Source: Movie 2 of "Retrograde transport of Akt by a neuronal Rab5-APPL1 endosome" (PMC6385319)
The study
The authors film fluorescently tagged early-endosome proteins in primary cultures of mouse embryonic hippocampal neurons and use automated tracking to quantify how endosomes behave in axons. Rab5 is a small GTPase of early endosomes; APPL1 is a Rab5 effector and signalling adaptor.

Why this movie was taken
It is a check on the tagged markers, made before APPL1 motility was analysed. Living neurons co-express GFP-Rab5 (green) and mCherry-APPL1 (red); the paper describes introducing its tagged proteins with lentivirus. No drug treatment is mentioned. Three panels show the same field: left, colour merge; middle, APPL1 alone in grey; right, Rab5 alone in grey. The paper's fast imaging used a spinning disc microscope with a 100x objective, both colours recorded simultaneously, at 2 to 4 frames per second. The printed clock runs from 0 to about 8 min 30 s. Scale bar 20 µm. The yellow cross is not explained. Whether this field lies in a microfluidic chamber, and which way the cell bodies lie, is not stated.

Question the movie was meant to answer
How do the APPL1 and Rab5 signals relate to each other in space and over time in living neurons?

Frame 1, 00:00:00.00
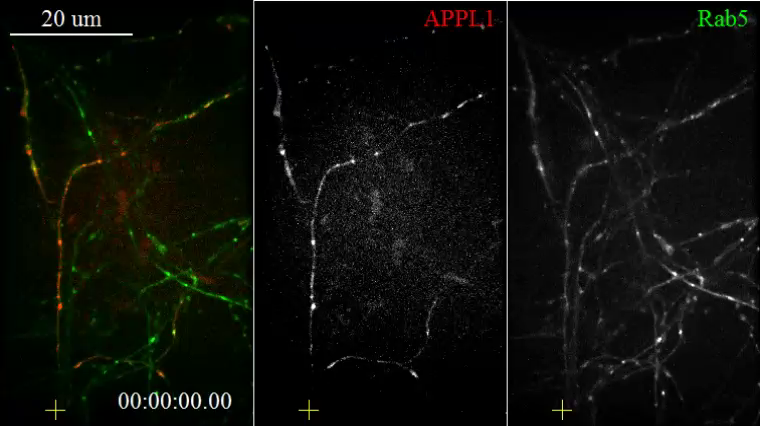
These neurites from hippocampal neurons carry early endosomes, the compartments that receive freshly internalised membrane and receptors. In its GTP-bound form, Rab5 sits on these membranes and recruits effectors. One is APPL1, which binds Rab5 and curved membrane through its BAR-PH region and links endosomes to receptor signalling. In other cells, APPL1 often marks an early stage and is lost as PI3P builds up and EEA1 takes over, though some APPL1 endosomes are stable. In axons, dynein and kinesins can carry such organelles along microtubules. The movie asks whether tagged APPL1 and Rab5 share carriers and stay together over time.

At the start, both proteins occupy bright puncta strung along thin processes, over fainter continuous signal that probably includes cytosolic protein and unresolved small vesicles. APPL1 stands out in only a few neurites, including a long one that bends sharply and one with swellings; these also contain Rab5, and several puncta overlap in the merge. Rab5 fills a much wider network, much of it without clear APPL1. Uneven lentiviral expression is a likely reason, so Rab5-only neurites do not show that their endosomes lack native APPL1. The grainy APPL1 haze mid-field is probably background or out-of-focus material. One frame cannot separate moving from stationary endosomes, or shared carriers from close neighbours.

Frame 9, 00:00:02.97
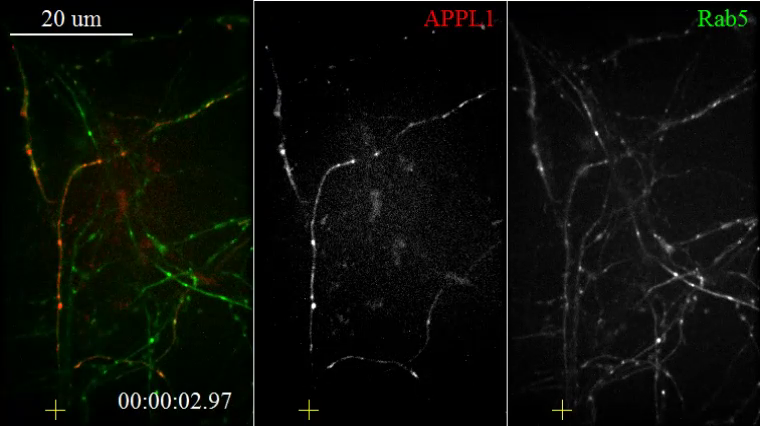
Most of the endosomes hold their place over these three seconds. The brightest APPL1 puncta on the sharply bent neurite and on the swollen one stay put, as do the brightest Rab5 puncta. They are probably tethered, held at swellings, or paused between motor runs. Three seconds is too short to call them permanently stationary.

A likely exception lies in the thin, curved neurite in the lower part of the field. An APPL1 punctum there shifts along the process by nearly 2 µm, mostly in the first second or two, and then appears to rest. The Rab5 signal seems to shift with it. That would fit one carrier bearing both proteins, moved by a microtubule motor at roughly 1 µm/s. Its direction relative to the cell body is unknown.

Faint APPL1-containing stretches look more continuous now, but the background grain has also softened, so this is not evidence of new APPL1 recruitment.

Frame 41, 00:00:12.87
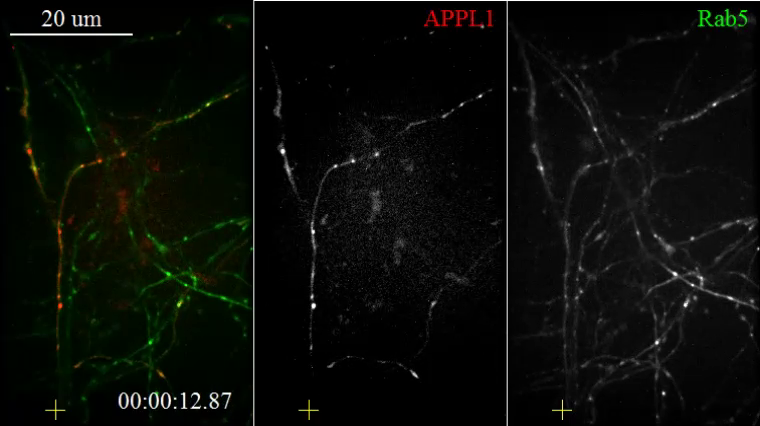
The neuron at the lower right gives the clearest sign yet of a shared carrier: an endosome bearing both APPL1 and Rab5 travels along its thin curved process. It is probably the punctum that shifted earlier and then rested. It stays nearly still until about 8 to 10 s, then moves 2 to 3 µm toward the crossing Rab5-rich neurites, at roughly 0.8 µm/s. Both signals arrive together, which is hard to explain by two neighbouring organelles. Such a pause and run suits a microtubule motor engaging after a stall. The brighter Rab5 at its new position may come partly from the crossing neurites, not fresh recruitment.

On the sharply bent neurite, one APPL1 punctum does much the same, advancing about 2 µm toward the bend, mostly in the last three seconds; accompanying Rab5 is less clear there. The larger punctum farther along does not move, so neighbouring endosomes in one neurite are regulated individually, perhaps by tethering or motor activation.

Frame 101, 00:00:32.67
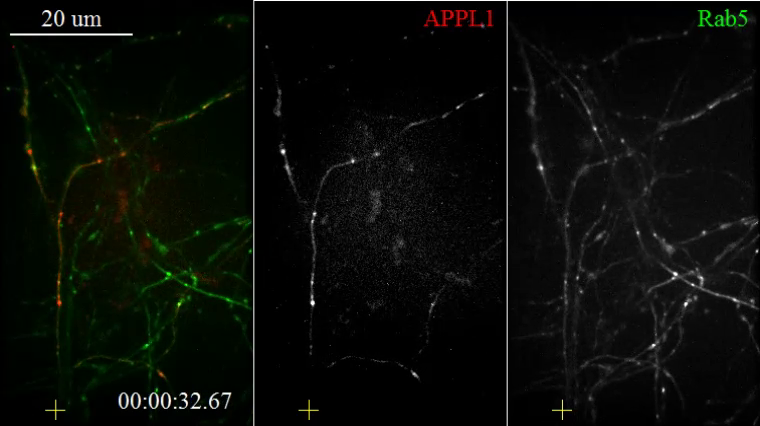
The shared carrier in the lower-right neuron reverses direction twice, so it probably has opposing motors, most likely dynein and a kinesin, available on the same organelle. It rests until about 17 s, retreats roughly 2 µm by 23 s, pauses, then returns between about 27 and 33 s almost to where it started. APPL1 and Rab5 stay together throughout, which greatly strengthens the case for a single endosome. Some Rab5 stays behind during the retreat, so the crossing neurites did add signal there. Averaged over each leg the speed is only about 0.4 µm/s, perhaps because brief stalls are included. The net transport is close to zero.

On the sharply bent neurite, an APPL1 endosome waits for most of the interval, then runs about 2 µm toward the bend in the last three seconds. The largest punctum shifts by less than half a micron, so it still looks held. Smaller APPL1 peaks between them fade or shift, too ambiguously to call fusion or loss of APPL1.

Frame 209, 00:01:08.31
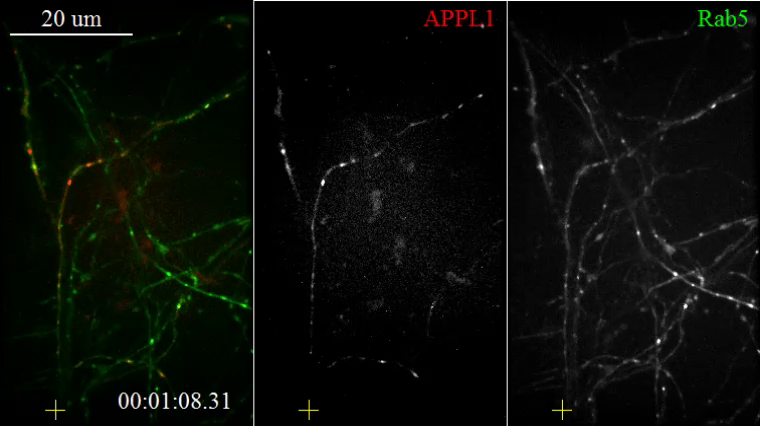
The large APPL1 endosome on the sharply bent neurite ends its long wait and becomes a sustained carrier, covering about 20 µm and entering the bend. It advances roughly 2 µm by 39 s, stalls until about 50 s, then travels at about 1 µm/s with one slower stretch, as expected for a microtubule motor engaging more steadily. This corrects the view that it was held: it was only paused.

The smaller endosome ahead sets off at about the same time, running some 9 µm around the bend before settling beside another APPL1 punctum by 62 s. They stay distinguishable, so fusion is not shown. The shared direction suggests one dominant motor, probably dynein if this is an axon and the soma lies that way, which is unknown.

The large carrier stays compact and APPL1-rich, and a fainter Rab5 signal travels with it along the run, so it is probably a shared carrier with a high APPL1-to-Rab5 ratio. A brighter Rab5 punctum coincides with it during the stall, and some of that Rab5 stays behind when it leaves, so a neighbour probably contributed there. The ratio therefore seems to differ among endosomes. The shared carrier at the lower right shows little net movement.

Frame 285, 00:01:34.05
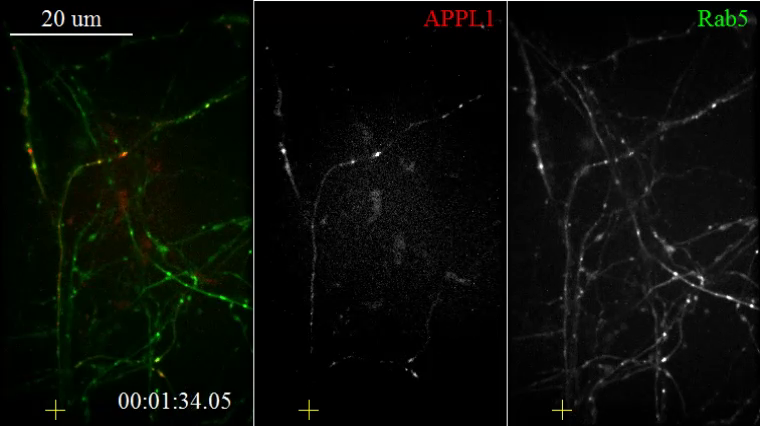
The endosome near the Rab5-rich crossing now makes a long, one-way journey, giving the strongest evidence so far that APPL1 and Rab5 share a moving carrier. Probably the one that shuttled earlier, it travels about 10 µm along the thin process away from the crossing. Both signals arrive together, so they remain on one endosome well beyond the neurites that confused earlier comparisons. Its progress is uneven, averaging about 0.4 µm/s, with a stall at about 1:18–1:23 and its fastest run just after, and no clear reversal. One motor type probably now prevails, with brief stalls.

On the sharply bent neurite, the large APPL1 endosome runs about 4 µm around the bend by 1:13, then bunches with those ahead, and bright Rab5 creeps about 2 µm along with the bunch. The bunch then separates: one APPL1 punctum stays near the crossing neurite with the bright Rab5, while the brightest APPL1 advances several micrometres farther by 1:34 with only weak Rab5. Lasting fusion of the whole bunch is therefore unlikely, but whether the large carrier passed its neighbours, or left Rab5 behind with one of them, is unclear. The brightest endosome on the swollen neurite stays put.

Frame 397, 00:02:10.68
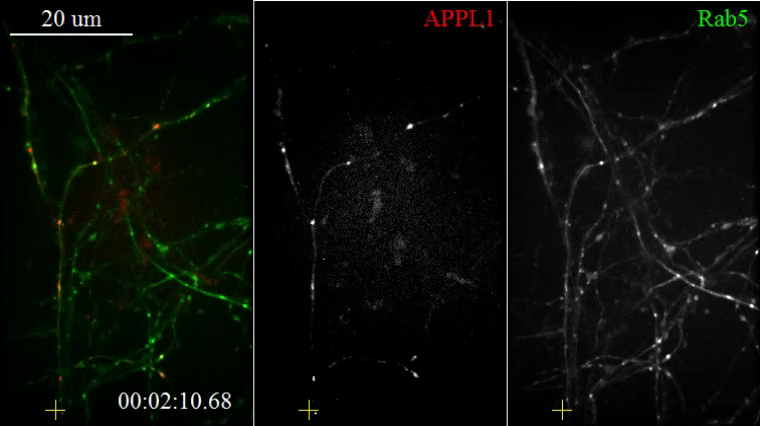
A new group of APPL1 endosomes enters the sharply bent neurite from its lower end, and all those that can be followed travel toward the bend, as earlier carriers did. One appears by about 1:52 and at least two are on the straight stretch by 1:59. The leading one then covers nearly 9 µm in 6 s, about 1.5 µm/s, before slowing to roughly half that; the one behind averages 0.7 µm/s, and another enters by 2:11. Repeated one-way traffic fits a uniform microtubule array and one dominant motor, probably dynein if this is an axon with its soma that way. Speeds still differ among carriers.

Past the bend, the brightest APPL1 endosome runs about 7 µm by 1:40, then parks for 30 s. A weak Rab5 punctum appears at the parking place as it arrives, so it probably carries a little Rab5. By contrast, the nearly stationary punctum behind it is bright for both proteins and has kept most of the Rab5 seen earlier in the bunch. The entering carriers also look APPL1-dominant, with only weak Rab5 along the leader's path. Overlap therefore varies between endosomes in one neurite.

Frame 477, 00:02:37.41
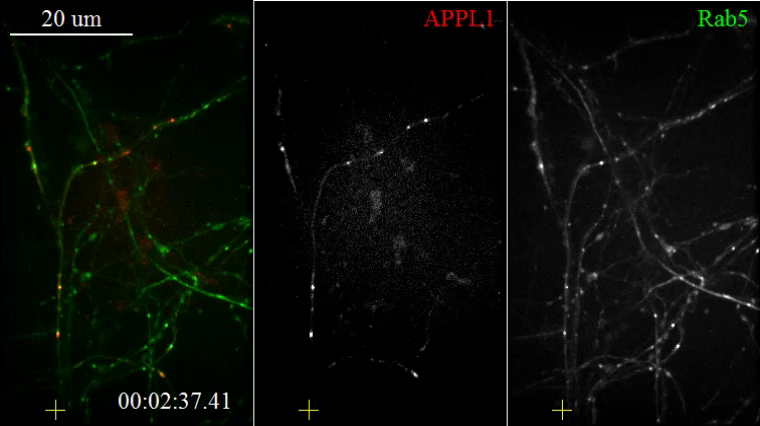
The sharply bent neurite keeps delivering APPL1 endosomes in one direction, with each carrier alternating between waiting and running. The leading one rests where the swollen neurite converges, then covers about 8 µm into the bend between 2:15 and 2:20, roughly 1.7 µm/s. The next carrier reaches almost the same spot by 2:24 and halts until at least 2:28. A shared stopping place suggests a local obstacle, such as microtubule ends or crowding, though two cases could be coincidence.

Behind them, one endosome waits near the lower end until about 2:20, then climbs 15 µm, peaking near 1.4 µm/s; another follows more slowly.

The slower follower is the clearest shared carrier yet in this neurite: a bright Rab5 punctum enters with its APPL1 and travels with it for about 8 µm. The faster one ahead carries only a little Rab5, so successive carriers in the same track differ severalfold in Rab5 content. At least one carrier appears to pass the stationary APPL1- and Rab5-bright endosome beyond the bend, so that endosome does not block the track. At the lower right, the shared endosome starts back toward the crossing neurites after about 2:32.

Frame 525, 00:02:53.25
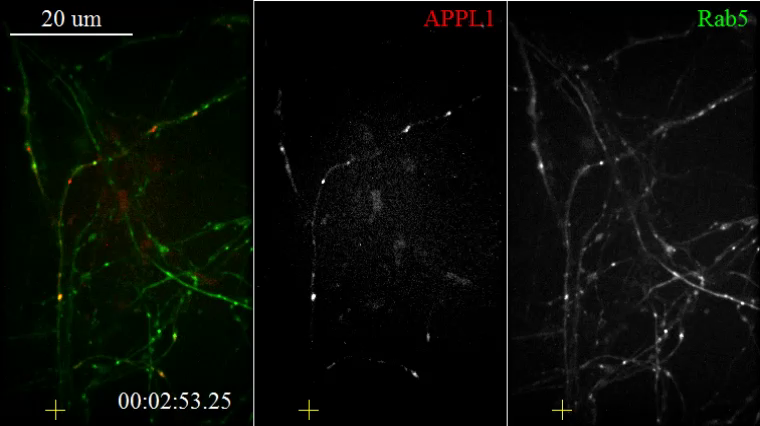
The sharply bent neurite sends two more APPL1 endosomes toward the bend, each stepping on its own schedule. The leading one runs at 1.2–1.6 µm/s, stalls from about 2:42 to 2:47 just before the swollen neurite converges, then enters the bend at about 2 µm/s by the end, covering some 17 µm. The one behind averages only 0.4 µm/s. This stall is on the straight stretch, short of the stop I suspected of being a local obstacle, so pauses are not confined to one site; motor detachment or transient tethering probably contributes.

The slower carrier keeps its bright Rab5 as it moves, whereas the faster one is more APPL1-dominant. Two examples cannot tie Rab5 to speed. A resident Rab5-rich endosome on the same stretch backs up about 2.5 µm from 2:38 and meets the slower carrier by 2:52, moving against the main traffic, so opposing motors probably act here too. Afterwards one spot bright in both proteins is left, which could be fusion or close contact. Past the bend, one APPL1 endosome creeps several micrometres onward with a weak Rab5 signal, and another closes on the spot it left.

At the lower right, the shared endosome moves another 2 µm or so back along its thin process, mostly by 2:40, and stops with both proteins still together.

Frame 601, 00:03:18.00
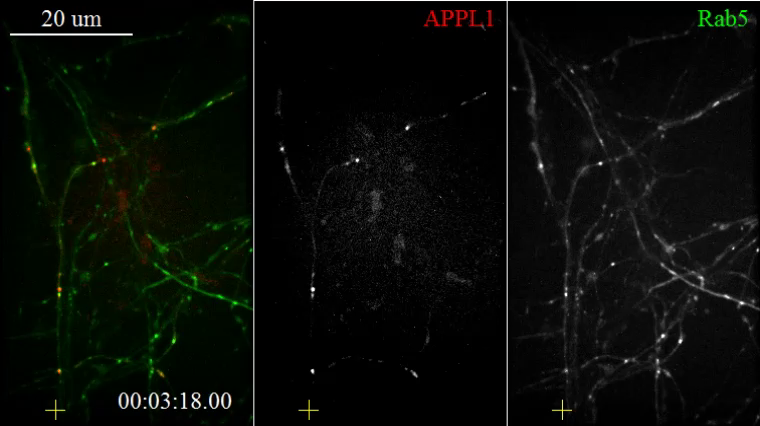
The sharply bent neurite now shows an APPL1-rich carrier meeting a Rab5-bright endosome and apparently leaving it behind. The carrier covers about 4 µm by 2:57, nears the stationary endosome beyond the bend, passes it, and parks just over 1 µm farther on from about 3:01. Rab5 stays bright at the old site, so that overlap was an encounter, probably not fusion, although APPL1 exchange remains possible.

The slower carrier, now joined by the resident Rab5 endosome, advances only about 1 µm, then stalls as one spot that is bright in both proteins. For several seconds near the end its main APPL1 peak lies just ahead of the brightest Rab5 peak, with a smaller APPL1 peak behind. The two endosomes have therefore probably not fully merged, and the Rab5 here is partly the carrier's own and partly the resident's. A new APPL1-rich endosome enters from the lower end by 3:14, moving at about 0.7 µm/s in the usual direction.

By contrast, the shared endosome at the lower right drifts about 2 µm and reverses after 3:14, fitting opposing motors. Its APPL1 is dimmer at the end, but focus could explain that as readily as APPL1 loss.

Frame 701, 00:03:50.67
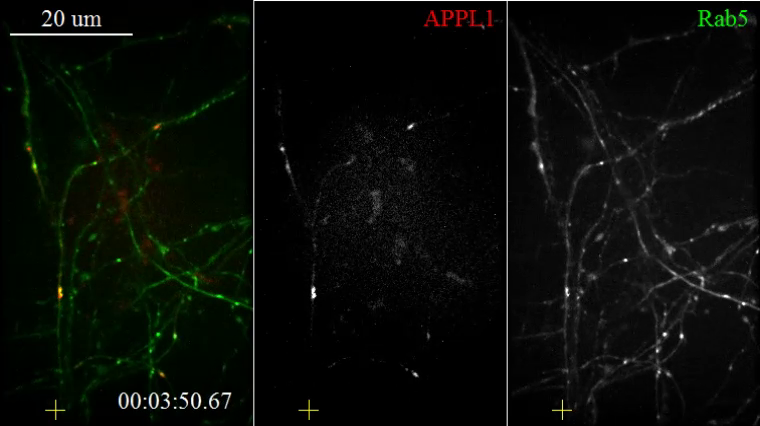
The sharply bent neurite turns from a thoroughfare into a queue. The leading APPL1 endosome on its straight stretch does not move throughout, now stalled for over 30 s, while two carriers close in from behind. The first covers nearly 10 µm by 3:29, reaching about 1.2 µm/s, then waits more than 3 µm short until after 3:40. The next follows at roughly 0.5 µm/s. By 3:51 all three lie within about 1–2 µm. A shared barrier or crowding is possible, but the first follower stopped well before contact, so direct blocking cannot explain that pause. The first follower also brings its own Rab5, weaker than that on the stalled endosome but moving with it. The tight cluster still does not show fusion.

Beyond the bend, the parked APPL1-rich carrier has left by 3:24, probably toward the punctum farther along. The Rab5-bright endosome it passed remains with little APPL1, supporting an encounter rather than fusion; passing carriers may have supplied some APPL1 I earlier assigned to it.

A shared endosome in a lower-right process shuttles about 2 µm back and forth. Its APPL1 is clearly lower in the last 10–15 s while Rab5 stays bright, possibly APPL1 leaving the membrane, though focus may contribute.

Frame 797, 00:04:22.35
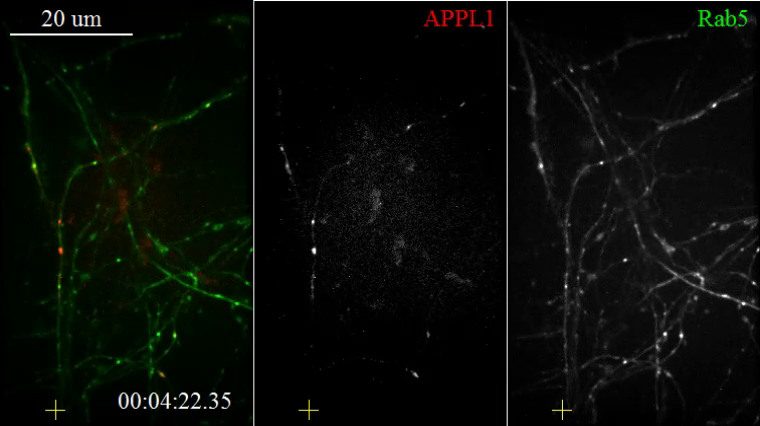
The queue on the sharply bent neurite releases its APPL1 endosomes in the usual direction, so the stall was temporary and the cluster did not fuse into one lasting organelle. The group creeps under 1 µm by 3:57, then separates. By 4:07 its front has run about 9 µm, close to 1 µm/s, before stopping by 4:12 near the swollen neurite's convergence, where earlier carriers also paused. A recurrent local obstacle now looks more plausible. A brighter carrier halts about 6 µm behind, then creeps only about 1 µm; smaller ones trail. Which queued endosome became which is unclear.

The brightest Rab5 stays at the old queue and now has only weak APPL1, while the bright departing carrier takes a smaller Rab5 signal with it. The Rab5 left behind is brighter than the resident was before the carriers arrived, so the meeting probably redistributed the two proteins, either by exchange or because a Rab5-rich endosome from the traffic stayed there. Unresolved neighbours could give the same result.

Beyond the bend, the bright APPL1 spot proves to contain at least two endosomes: one stays, another leaves by about 4:01 and travels some 9 µm by 4:17. It stops beside a Rab5 punctum that was there all along, so this overlap is not evidence of a shared carrier. The lower-right shared endosome barely moves and keeps its lowered APPL1.

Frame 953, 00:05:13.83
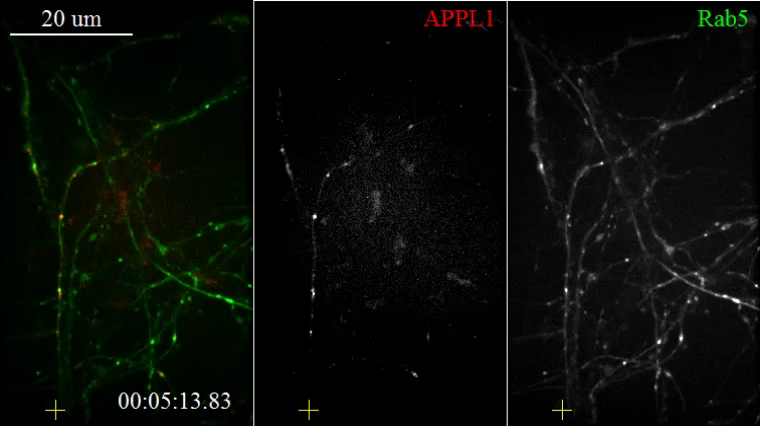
The sharply bent neurite carries its brightest APPL1 endosome slowly into the convergence point while another waits ahead. The bright one creeps about 2.5 µm by 4:48 (0.1 µm/s), far slower than earlier runs, perhaps through drag or intermittent motor engagement. It closes on the waiting endosome by 4:57. Separate APPL1 puncta then appear in the bend, one some 8 µm ahead by 5:06 and a second by 5:14, so the meeting released carriers rather than clearly fusing them. A bright APPL1 endosome remains at the convergence, again favouring a local obstacle there. A distinct Rab5 peak has crept along with it, so it is a shared carrier.

Two more carriers enter from the lower end, moving the usual way at 0.5–0.7 µm/s. By 5:14 the first has reached the Rab5 punctum left near the old queue, so that overlap may be only an encounter.

Beyond the bend, the fast APPL1 carrier moves on by 4:31, while the Rab5 punctum it had stopped beside stays in place. The lower-right shared endosome stays put with both proteins, its APPL1 dim relative to Rab5.

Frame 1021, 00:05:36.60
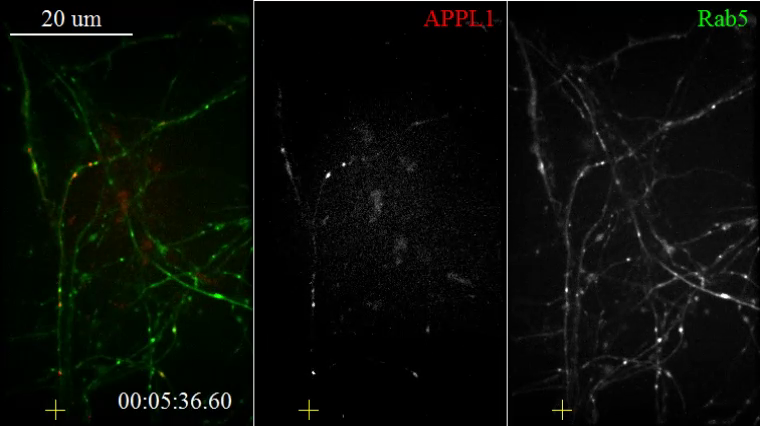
The sharply bent neurite clears its waiting place: the bright APPL1 endosome at the convergence holds until about 5:23, then runs some 7 µm into the bend in about 4 s, roughly 1.6 µm/s, most likely taking the spot another carrier had left after 5:17. Its Rab5 leaves the convergence in the same second and arrives with it, so this is one carrier bearing both proteins, and Rab5 does not keep it from moving fast. A follower slows about 3 µm short of the convergence around 5:25–5:29, then runs straight through at 1.2–1.4 µm/s and by 5:37 overlaps the endosome parked in the bend. Any obstacle at the convergence is therefore transient or selective, perhaps reflecting motor detachment. The brighter combined spot need not mean fusion.

Behind them, another carrier stalls near the old queue and slips back perhaps 1 µm after 5:29. It ends about 2 µm short of the lingering Rab5 punctum, showing again that proximity here is not a lasting association. A new APPL1-rich endosome enters from the lower end by 5:29 and soon slows.

In the bend, the leading APPL1 endosome stops just short of the bright Rab5 punctum. The lower-right endosome stays put with both proteins.

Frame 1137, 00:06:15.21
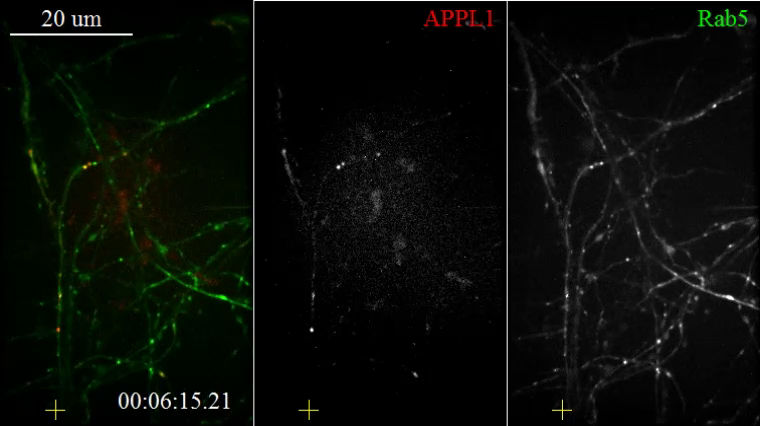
The sharply bent neurite shows a clear reversal of an APPL1 carrier: the one near the old queue slips back about 2.5 µm by 5:49, turns, and advances roughly 4 µm to overlap the lingering Rab5 punctum by 6:15. The Rab5 endosome itself starts to slip back from about 6:13, just as the carrier arrives. A few of these mostly one-way carriers therefore probably have opposing motors too, although drifting while detached could explain a backward leg. Behind it, the bright APPL1 endosome from the lower end only creeps, covering 7 µm at about 0.2 µm/s and slowing near the end, perhaps because its motors engage intermittently or pull against drag. A modest Rab5 signal creeps with it.

In the bend, the bright APPL1 spot moves about 2.5 µm to meet the leading endosome by 5:49. Two puncta are separate again by 5:55, and another lies about 6 µm ahead by 6:15, so there is no sign of lasting fusion. A Rab5 peak accompanies the arriving spot, supporting shared membrane, although close neighbours remain possible.

At the lower right, one shared endosome stays put; another shifts about 3 µm toward the crossing neurites by 6:03, then turns back, both proteins dimming together as it reverses, possibly by leaving focus.

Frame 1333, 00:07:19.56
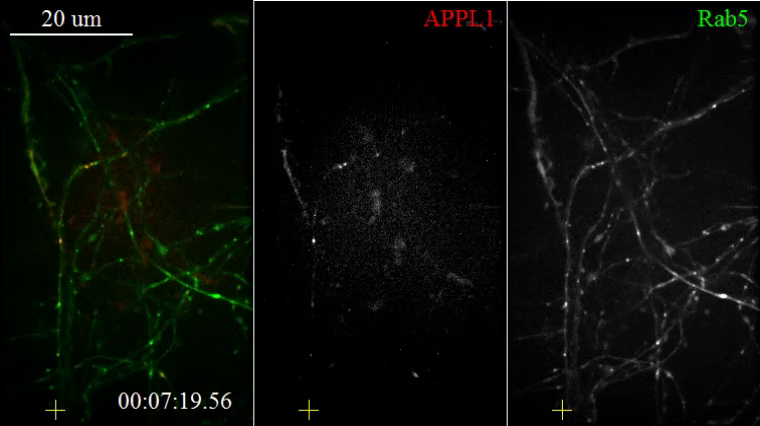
The sharply bent neurite now sets its brightest Rab5 endosome in motion. Stationary for about three minutes, it retreats some 5 µm toward the lower end by 6:24, with its weak APPL1, leaving the carrier that had just reached it. It comes close to the bright, slow APPL1 endosome, which rests until about 6:30. The two then advance about 2–3 µm, overlap by about 6:40, and part after 6:56, when the APPL1 endosome moves on and the Rab5 stays with only weak APPL1. Opposing motors probably act on the Rab5-rich endosome, and both meetings ended without lasting fusion.

The bright APPL1 endosome speeds up after 7:06, covering about 8 µm by 7:18 at roughly 0.7 µm/s before halting, so its earlier creeping was a temporary state. The carrier that had reversed leaves after 6:41 and runs about 10 µm to the convergence by 6:52, close to 1 µm/s. In the bend, neighbouring puncta carrying both proteins barely move for over a minute.

At the lower right, the travelling shared endosome waits, then runs 4–5 µm to the crossing neurites after 7:13, its APPL1 now faint; the other stays put. The swollen neurite meanwhile shows looped side projections in both channels, probably membrane protrusions, although a focus change could help reveal them.

